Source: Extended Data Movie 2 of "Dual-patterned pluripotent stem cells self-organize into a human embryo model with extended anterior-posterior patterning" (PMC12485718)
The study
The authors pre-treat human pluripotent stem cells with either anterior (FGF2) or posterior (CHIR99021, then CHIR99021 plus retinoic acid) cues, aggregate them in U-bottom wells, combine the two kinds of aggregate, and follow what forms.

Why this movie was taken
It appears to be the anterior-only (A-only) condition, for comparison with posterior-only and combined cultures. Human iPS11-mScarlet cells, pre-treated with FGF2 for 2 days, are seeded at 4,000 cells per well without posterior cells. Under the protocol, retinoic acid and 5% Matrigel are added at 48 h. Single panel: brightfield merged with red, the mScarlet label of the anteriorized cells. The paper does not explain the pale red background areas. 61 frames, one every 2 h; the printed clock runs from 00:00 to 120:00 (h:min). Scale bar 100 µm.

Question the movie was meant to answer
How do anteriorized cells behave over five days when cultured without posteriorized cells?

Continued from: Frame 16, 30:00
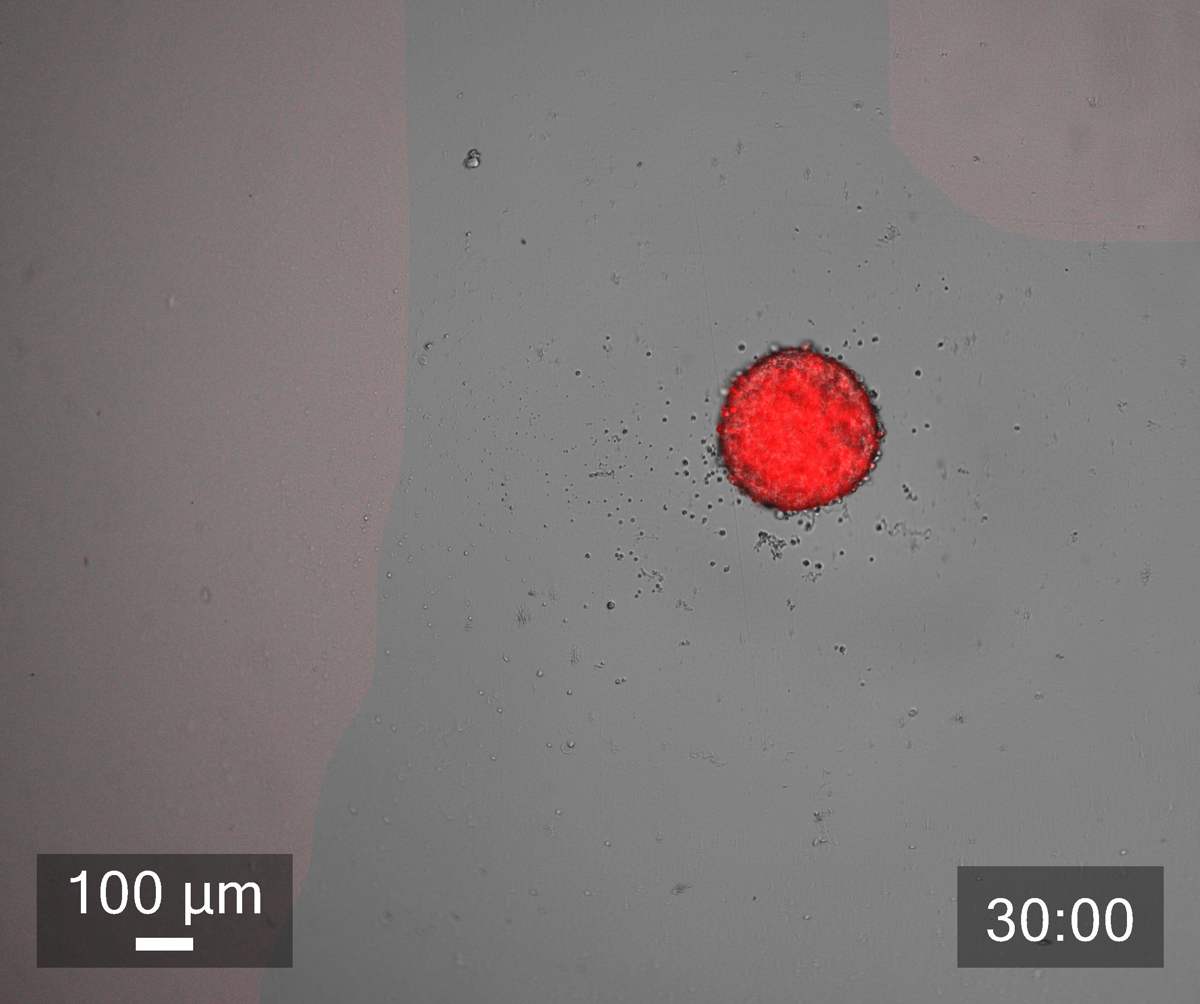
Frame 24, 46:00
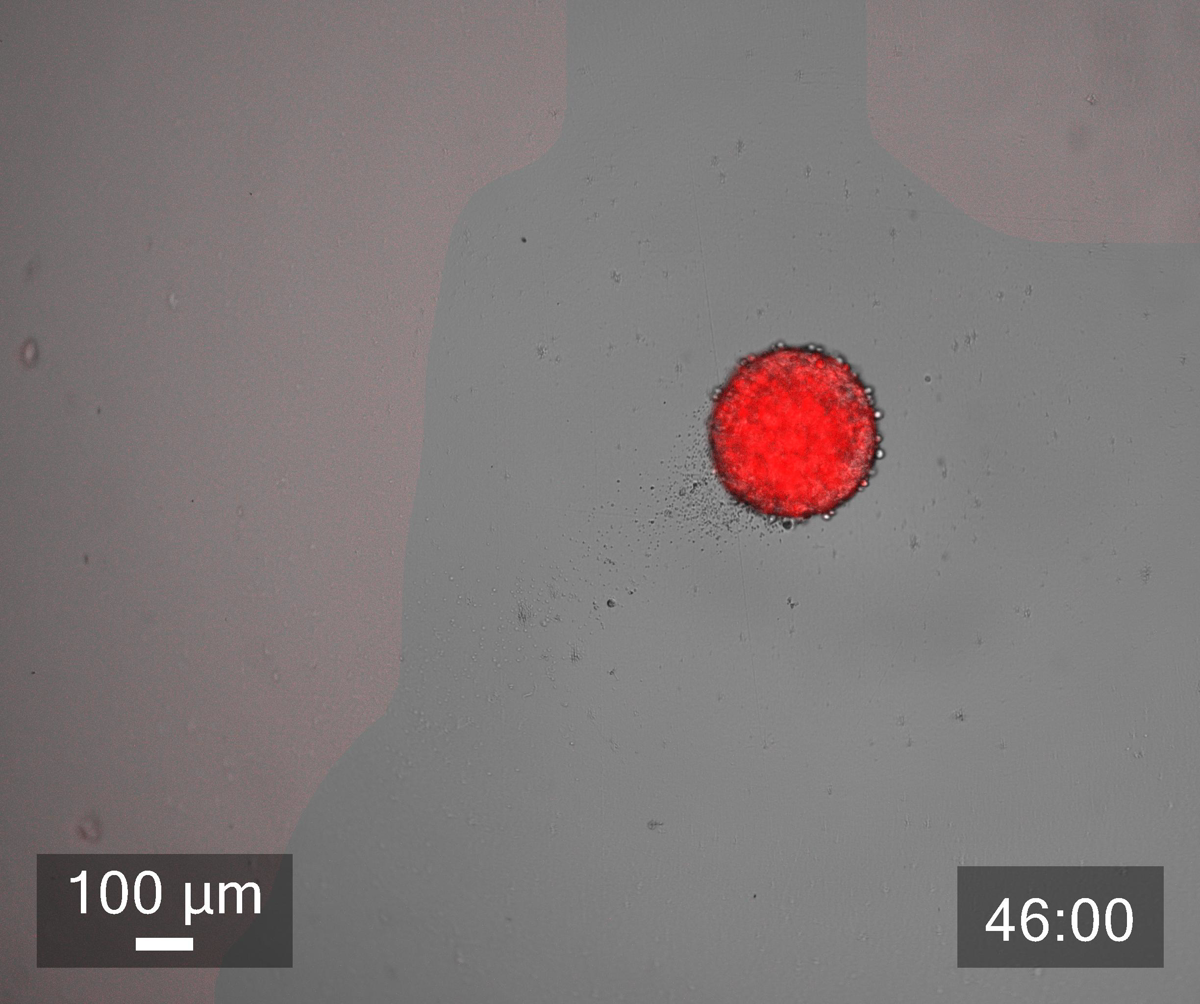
The anteriorized cells are now adding bulk slowly while keeping a round shape. The aggregate widens gradually from about 285 to 298 µm; if it is spherical, that is roughly 15% more volume in 16 hours. Division slightly outpacing cell loss would explain this, although settling or loosening could also widen it. Human pluripotent stem cells often double in about a day, so the gain is modest and suggests that death, slower cycling or smaller daughter cells limit growth.

More small, bright round bodies stud the rim, probably dying cells pushed out of the tissue, though no division or extrusion can be followed. The dark patches near the edge fade, consistent with shedding or a turned surface. Scattered particles gather into a finer fan on one side, probably settled and disintegrating debris rather than outgrowth. Before the scheduled retinoic acid and Matrigel, the cells show no lumen, bud or elongation axis.

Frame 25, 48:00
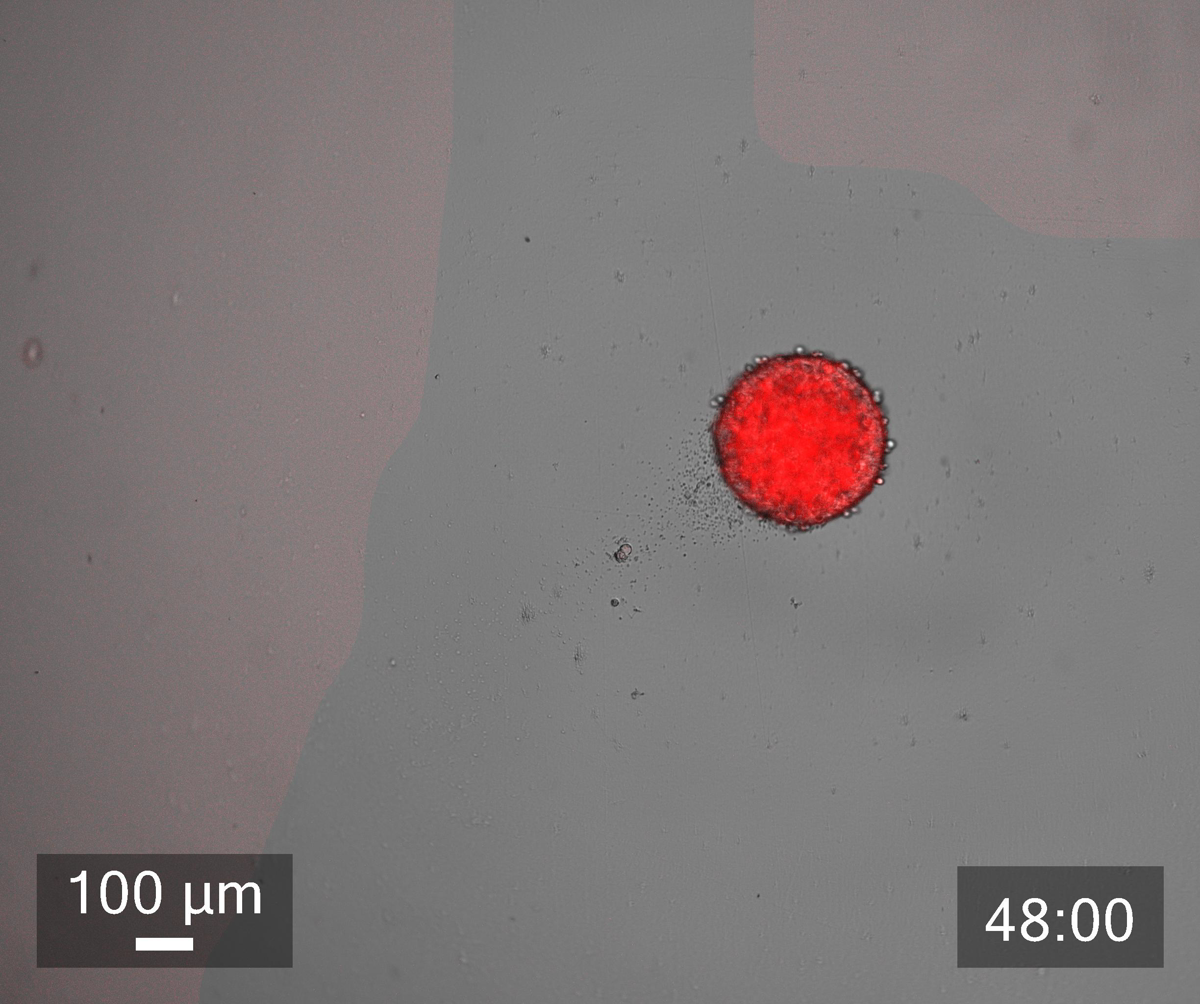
The anteriorized cells remain a round, cohesive aggregate, with no visible response to the scheduled retinoic acid and Matrigel. The fine debris fan survives beside the aggregate, whereas the probable handling near 24 h cleared the loose particles, so this image was probably taken before the addition. If so, it is the baseline for judging what those factors do. A gentle addition just before imaging cannot be excluded, because changes in gene expression and tissue shape would take longer to appear.

The width is about 300 µm, too close to the previous 298 µm to show further growth. The aggregate shifts by roughly 10 µm relative to the well, and its rim bodies and mScarlet-poor spots rearrange, so it may have rolled slightly. A weakly labelled clump about 25 µm wide is new beyond the fan. It is probably a few dying cells, either shed from the aggregate or newly settled, and it has no visible connection that would suggest outgrowth.

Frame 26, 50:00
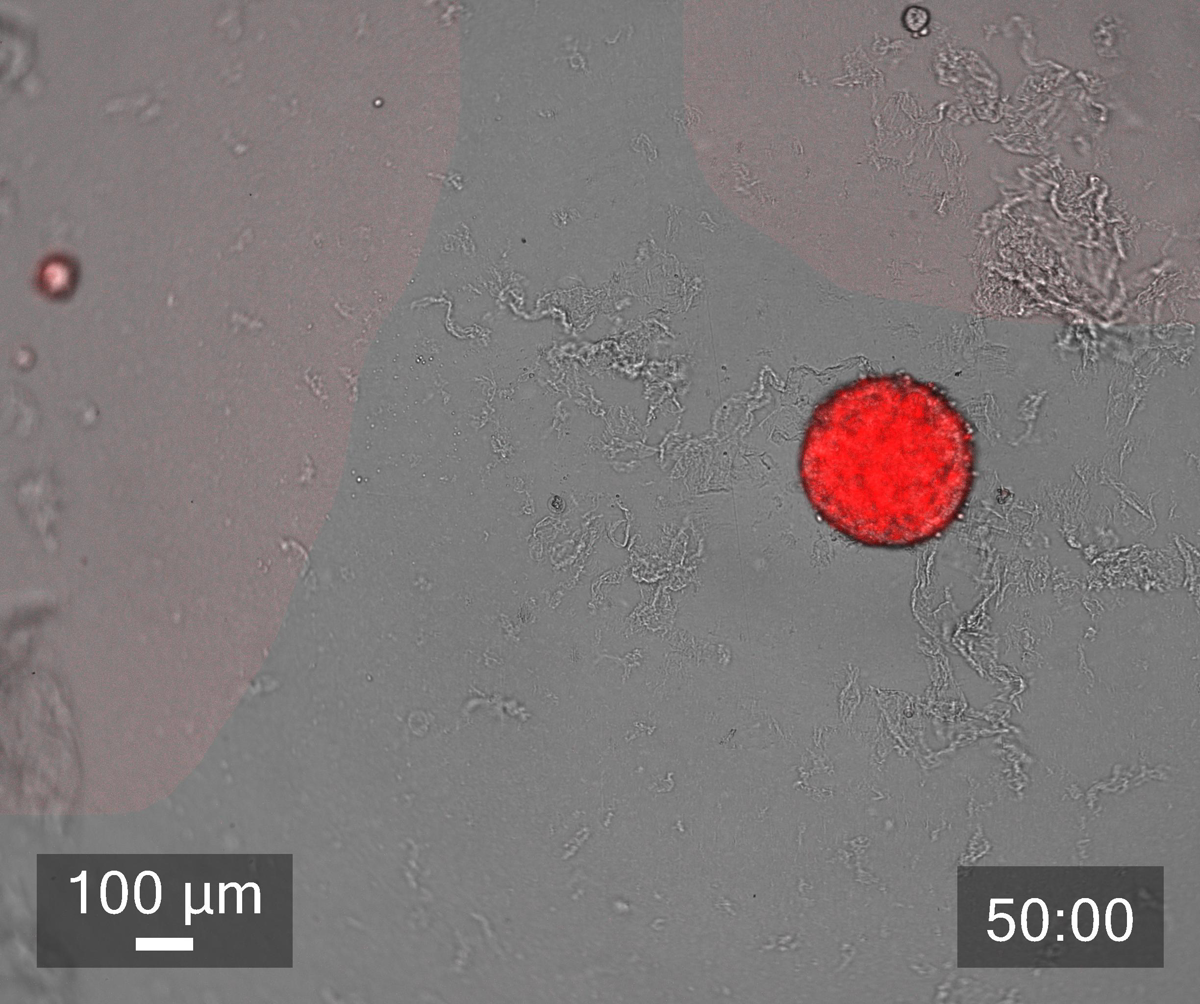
The anteriorized cells have now probably met the scheduled Matrigel, whose laminin- and collagen IV-rich proteins can bind integrins and help cells polarize. In one two-hour step, unlabelled wrinkled sheets and strands appear throughout the well, some touching the aggregate. They lack mScarlet and arise far from the cells as well as beside them, so they are better explained as patchy, partly gelled matrix than as outgrowth or newly secreted matrix. This supports reading 48:00 as the pre-addition baseline. Retinoic acid is invisible here, but was presumably added too.

The aggregate is displaced by about 160 µm, the debris fan disappears, and fewer round bodies stud the rim, all consistent with fluid flow during the addition washing away loosely held cells and fragments. Rolling could also hide some rim bodies. The aggregate itself stays circular and about 300 µm wide, so its cohesion again survives handling, with no lumen, bud or elongation yet.

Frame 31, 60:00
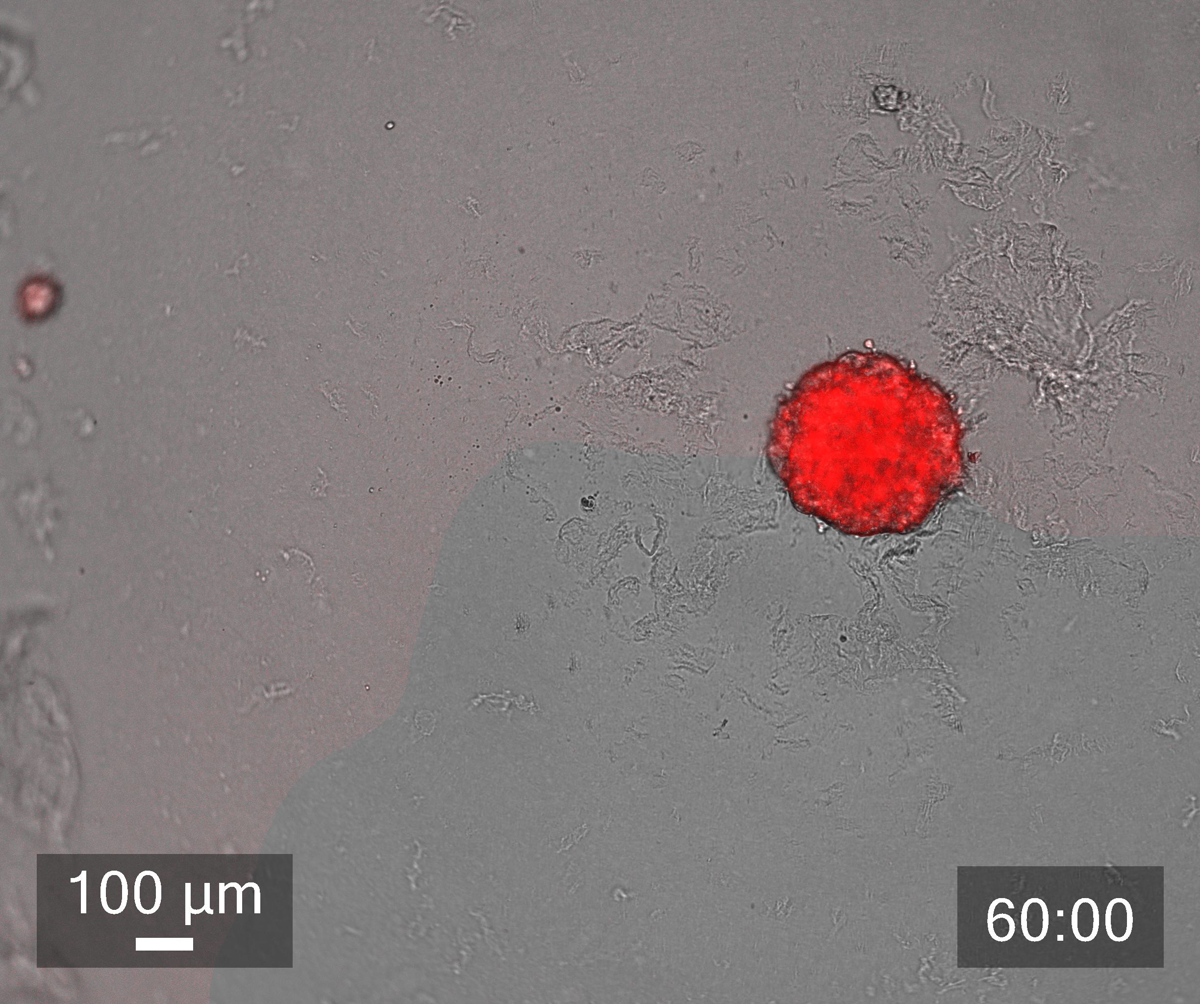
The anteriorized cells are now expanding as a tissue and reshaping their surface. The aggregate widens steadily from about 300 to 330 µm, roughly 30% more volume in ten hours if it is spherical, compared with about 15% over the earlier 16. Matrigel can promote survival through integrins, and the handling probably brought fresh nutrients. Faster net growth is therefore plausible, but flattening, swelling or hidden lumens could also add width.

From about 54:00 the smooth margin becomes shallowly scalloped all around, beneath a paler, mottled outer zone. Surface cells may be contacting matrix and organizing into small epithelial domains, although loosening or local division could also cause this. No clear lumen or dominant elongation axis is visible.

The matrix sheets flatten and several converge toward the aggregate, mostly by 54:00. Settling down the well explains this more simply than cell traction, because the shift largely precedes the scalloping and includes distant pieces.

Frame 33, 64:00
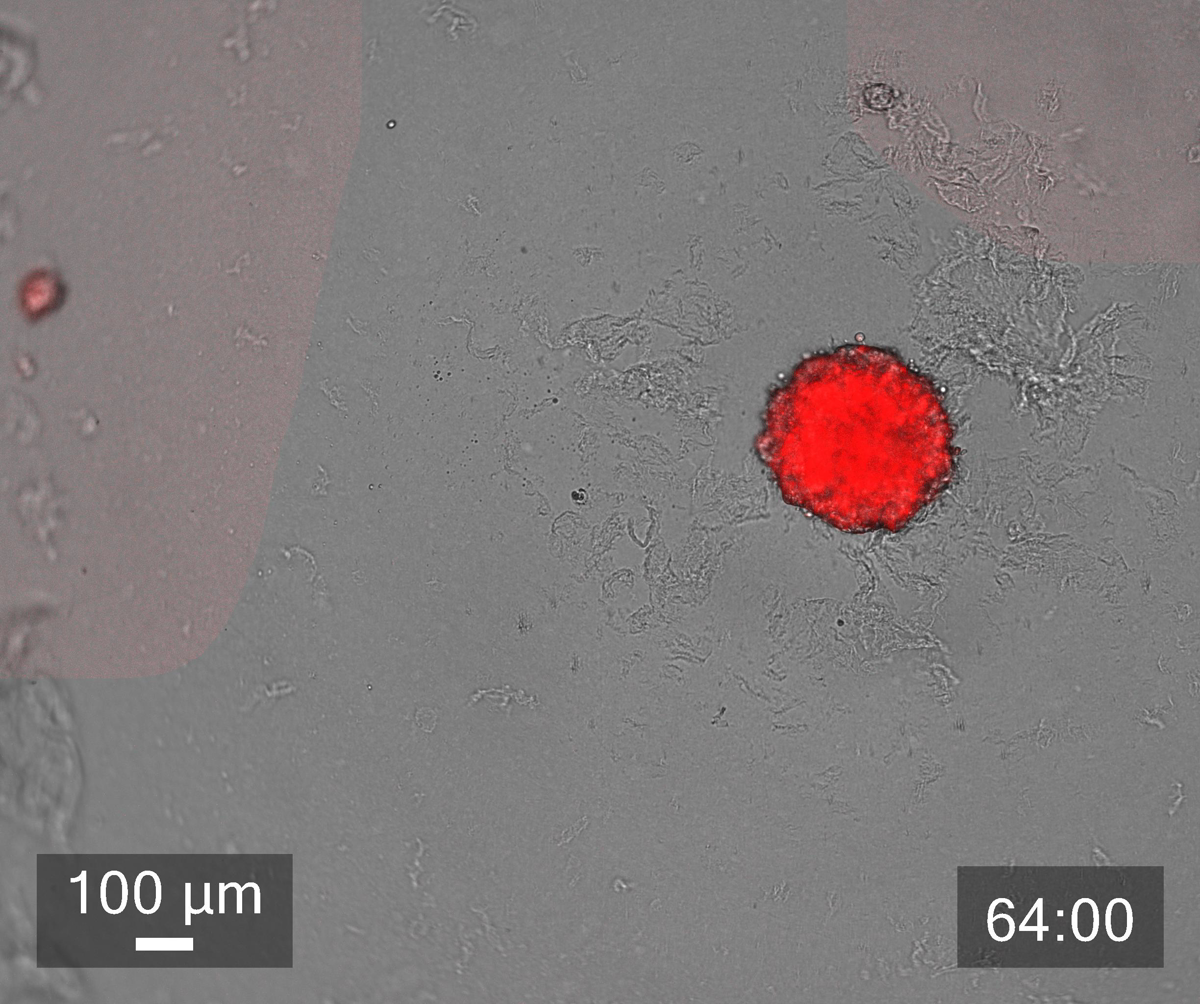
The anteriorized cells have almost stopped widening and remain one rounded tissue with an irregular surface. The aggregate measures roughly 330–340 µm, within about 1% of its 60:00 width, so the faster expansion that followed the probable matrix addition has levelled off. Division may be slowing, or balanced by cell loss or further compaction. The scallops persist, with one small pale bulge on a flank. This fits surface cells arranged locally, perhaps as small epithelial domains, rather than extending together along an axis. Dividing, loosened or extruding cells could make similar bumps, and no lumen can be made out through the dense mScarlet signal.

Several nearby matrix pieces creep about 15–30 µm, mostly toward the aggregate, which itself shifts by about 15–20 µm, while a distant particle stays in place. Cells may therefore be pulling on the matrix through integrins, so traction now deserves more weight than I gave it before. However, matrix on the far flank barely moves, and continued settling down the curved well remains possible.

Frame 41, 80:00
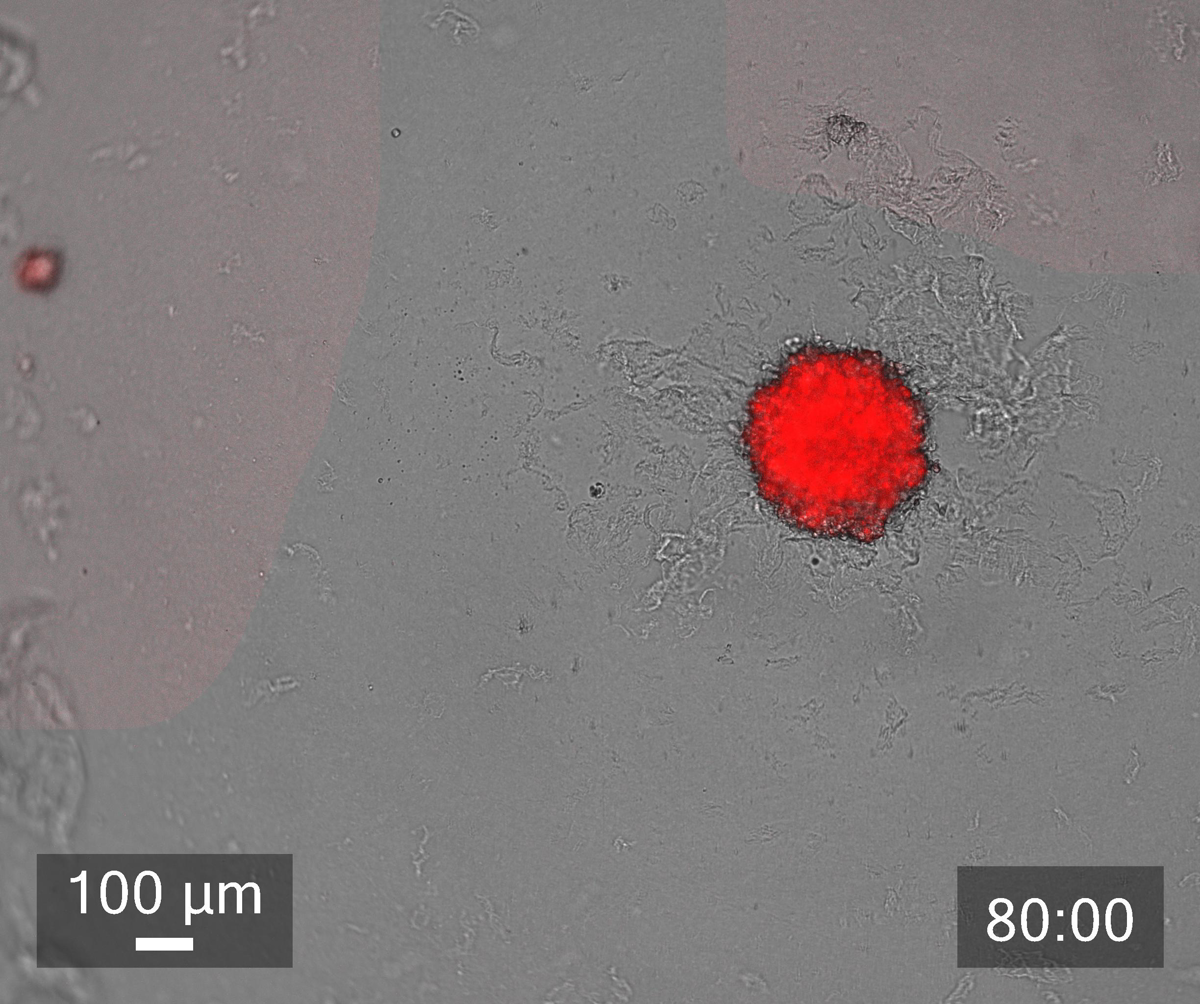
The anteriorized cells are probably now pulling the surrounding Matrigel inward. In other cultures, cells grip laminin and collagen through integrins and contract their actomyosin, drawing in and aligning a soft matrix. Here, sheets and small particles on several flanks creep steadily toward the aggregate, one particle by roughly 100 µm. On one side, matrix and aggregate approach each other. Pieces bunch into wrinkled clumps, and fine strands now radiate from the rim. Settling explains this less well than it did earlier, though it may contribute.

The tissue itself stops widening: it measures about 320 by 340 µm, against roughly 340 µm before, so division no longer clearly outpaces loss, compaction or shape change. Its granular, mScarlet-poor rim thickens, probably with gathered matrix and shed or dying cells. The earlier pale flank bulge disappears, while a blunt, labelled lobe about 50 µm wide emerges elsewhere by 72:00 and persists. It may be local rearrangement where cells hold matrix; it is too small to show an elongation axis, and no lumen is visible.

